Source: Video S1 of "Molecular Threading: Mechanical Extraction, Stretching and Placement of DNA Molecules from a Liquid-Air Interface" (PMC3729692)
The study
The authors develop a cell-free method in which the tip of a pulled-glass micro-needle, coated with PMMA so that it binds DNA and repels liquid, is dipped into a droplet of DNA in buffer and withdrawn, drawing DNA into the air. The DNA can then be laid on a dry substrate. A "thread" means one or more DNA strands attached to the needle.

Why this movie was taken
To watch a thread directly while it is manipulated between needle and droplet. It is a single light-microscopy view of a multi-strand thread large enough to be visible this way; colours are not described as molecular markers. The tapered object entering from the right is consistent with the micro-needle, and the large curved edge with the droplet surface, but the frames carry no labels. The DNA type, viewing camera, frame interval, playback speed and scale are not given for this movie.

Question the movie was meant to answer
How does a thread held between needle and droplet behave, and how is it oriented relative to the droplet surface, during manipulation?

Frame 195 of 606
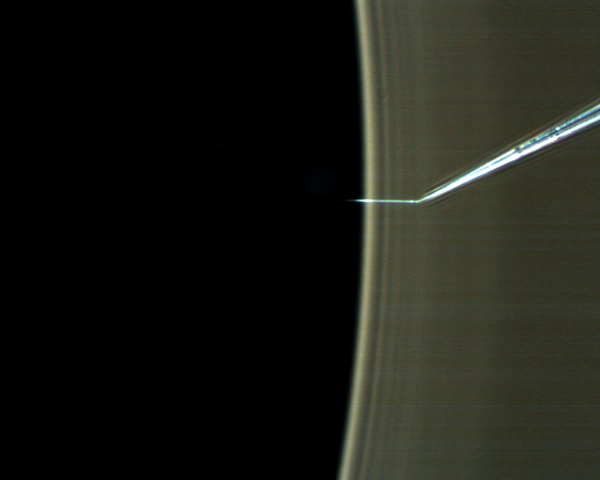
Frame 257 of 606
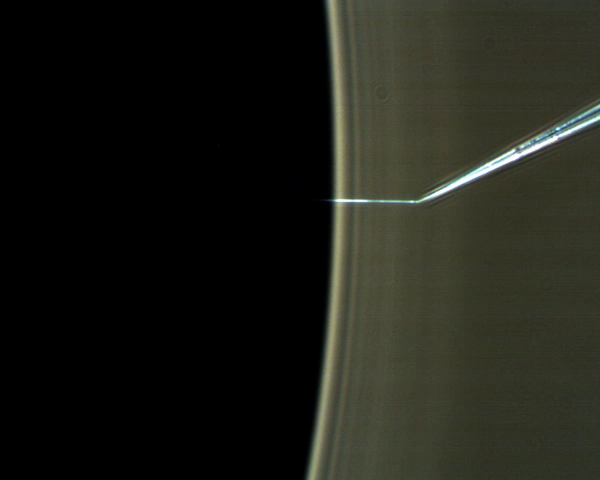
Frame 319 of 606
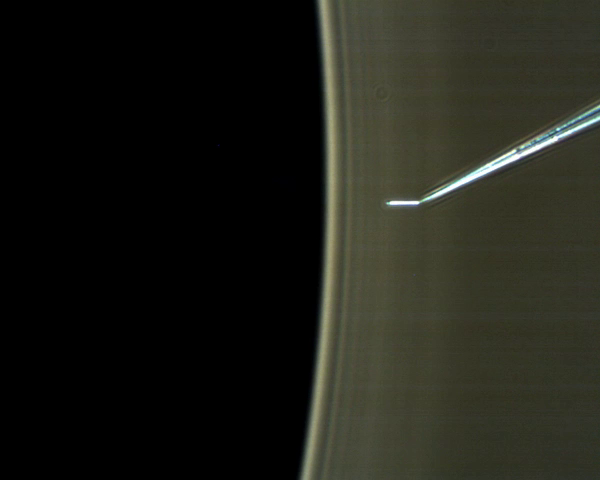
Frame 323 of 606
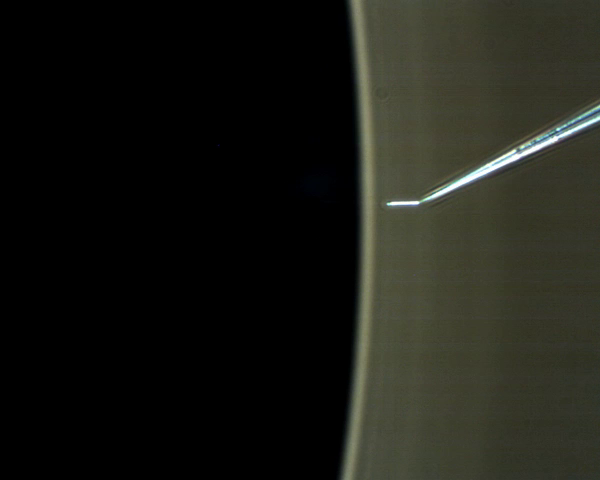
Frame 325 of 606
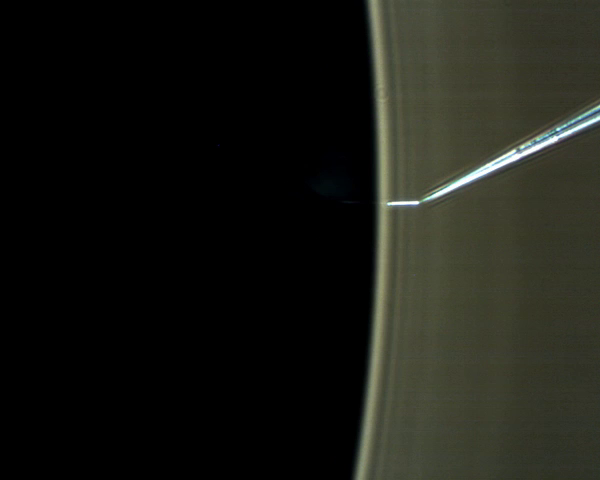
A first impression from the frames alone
At nearly the same length, the attached thread is thin and the detached rod is thick, so the amount of DNA in air probably changes with span. Seen: in frames 208 and 346 the attached thread is about as long as the later rod, yet it is a thin, dimmer line, while the rod is thick and bright. Inference: a fixed mass of rubber-like DNA stretched between tip and surface should be about equally thick at equal length. The mismatch argues against one elastic filament accounting for both the roughly threefold span change and the collapse. It favours strands entering the liquid as the span shortens, so that the rod holds the DNA of a long span packed into a short one. This is a more direct argument for feeding than the size of the extension alone, and the notes do not make it. Caveats: scattering also depends on hydration, packing and angle, and the rod may be saturated.

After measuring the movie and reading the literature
Droplet may reel a DNA thread in and out
In one movie, a DNA thread held between a needle and a droplet stayed thin at every attached length measured, became a thick stub when it came free, and was thin again within two frames of touching the droplet, which suggests, without proving, that the droplet takes up and pays out DNA.

This is one thread in one movie, released once and touched back once. The test that would settle it, counting DNA along the thread, cannot be run here.

A thread between needle and droplet can lengthen by stretching or by drawing more DNA from the liquid. The first reader saw a thin attached thread and a thick free stub of similar length. That is confirmed. None of 189 attached frames reached the brightness of the dimmest stub frame. Short attached threads measure about 2.4-2.5 px across and the stub 3.3-4.0, a figure clipping inflates; the stub is at least two to three times brighter per unit length. On re-contact, in the single case, the stub of frame 331 is a thin thread in frame 333, and frame 341 matches frame 331 in span.

Because the stub might be thick only through a submerged tail, I measured near-tip brightness against span. The thread does dim as it lengthens, but modestly. In the low-angle frames the slope corrected by unsaturated needle pixels is -0.20 [-0.30, -0.04], shallower than the -0.5 or steeper expected of a uniform fixed mass. Total signal in air rises roughly in proportion to length, although a bright band inflates this.

Several measurements go the other way. Farther from the tip, in frames 345-605, the slope is -0.60 raw and -0.48 corrected, compatible with a thinning thread. Using the visible foot to define span steepens slopes in frames 171-297 and in the low-angle set, and some intervals for 171-297 reach -1. The low-angle subset was chosen after the fact. My first, flatter result relied on a background that dims more than the needle, and I have withdrawn it.

I put about 70% on the amount of DNA in air changing with span, and about 40% on exchange with little stretch. Movement of DNA across the surface is inferred. Hydration, packing and stretch localised at the foot are untested.

The nearest opened paper is the source itself. It reports un-stretching on release, re-stretching on re-entry and excess DNA in the droplet. Its Figs 1, 3, 4, S1-S3 and S6 and File S1 contain no thickness comparison or brightness-span plot; the other figures were checked by legend only. Combing shows an interface pulling DNA out one way. What remains new is the matched-span contrast and the fast thinning on contact. It makes visible a mechanism the paper already implies.

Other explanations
(a) Fixed-mass uniform elastic thread: predicts brightness slope -0.5 (surface scattering), -1 (mass-proportional) or -2 (thin-cylinder). -2 lies outside every interval obtained. -1 is outside most, but not the foot-span or raw interval for 171-297. -0.5 is excluded in the low-angle near-tip window but not in 374-384 of 345-605. It also predicts a thick thread at short span, not seen. About 0.08.
(b) Air thread of nearly fixed mass, rod thick only because a submerged tail came out: snap-back does not test this, the slopes and total signal argue against it, imperfectly. Foot signal rose 561 to 2180 over frames 289-299 before release, which fits an emerging tail but overlaps the droplet rim. About 0.12.
(c) Hydration, packing or slackness raises rod scatter without more DNA: untested. Matched frames 331/341 and a near-level rod (-2.4 degrees) make angle unlikely only. About 0.1.
(d) Stretch confined near the foot, with a static segment at the needle: would keep near-tip brightness flat. Bright-band edge moved 0.17-0.18 px per px of span in 2 of 3 phases, against 0.55-0.59 for uniform stretch; the third gave -0.37 over 5 px. The band may be fixed illumination. Not excluded, and may coexist with feeding.
(e) Saturation: makes ratios lower bounds and widens the rod; does not create the contrast, since attached threads are almost unclipped.

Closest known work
Nearest opened: PMC3729692, the source. Same movie, same release and re-stretch, same reserve of excess DNA in the droplet. Left as new: the matched-span thickness contrast, the two-frame thinning on re-contact, and brightness against span.
PMC4726065 (molecular combing, passages opened): interface force of about 160 pN, overstretching to 1.6x, uniform stretching. Same pulling by an air-water interface; differs in being one-way, single-molecule and on a surface.
PMC92573 (Otobe & Ohtani 2001): possibly closer, tried but not in the open collection, so not compared. Six other searches gave nothing nearer. Capillary spooling of fibres in drops is from memory, a lead only.

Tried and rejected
Claim that brightness is independent of span: withdrawn. The far-background correction that gave slopes near 0 dims more than the needle does, so the needle-corrected slopes are preferred and are mildly negative. Bright band as a material marker: rejected, may be fixed illumination. Rod mass balance: rejected, rod clipped. Foot brightening as proof of a tail: rejected, overlaps the rim. Frames 1-169: viewed, not measured because of needle sweep and blur. Total airborne signal: kept as support only, since the bright band inflates long spans.

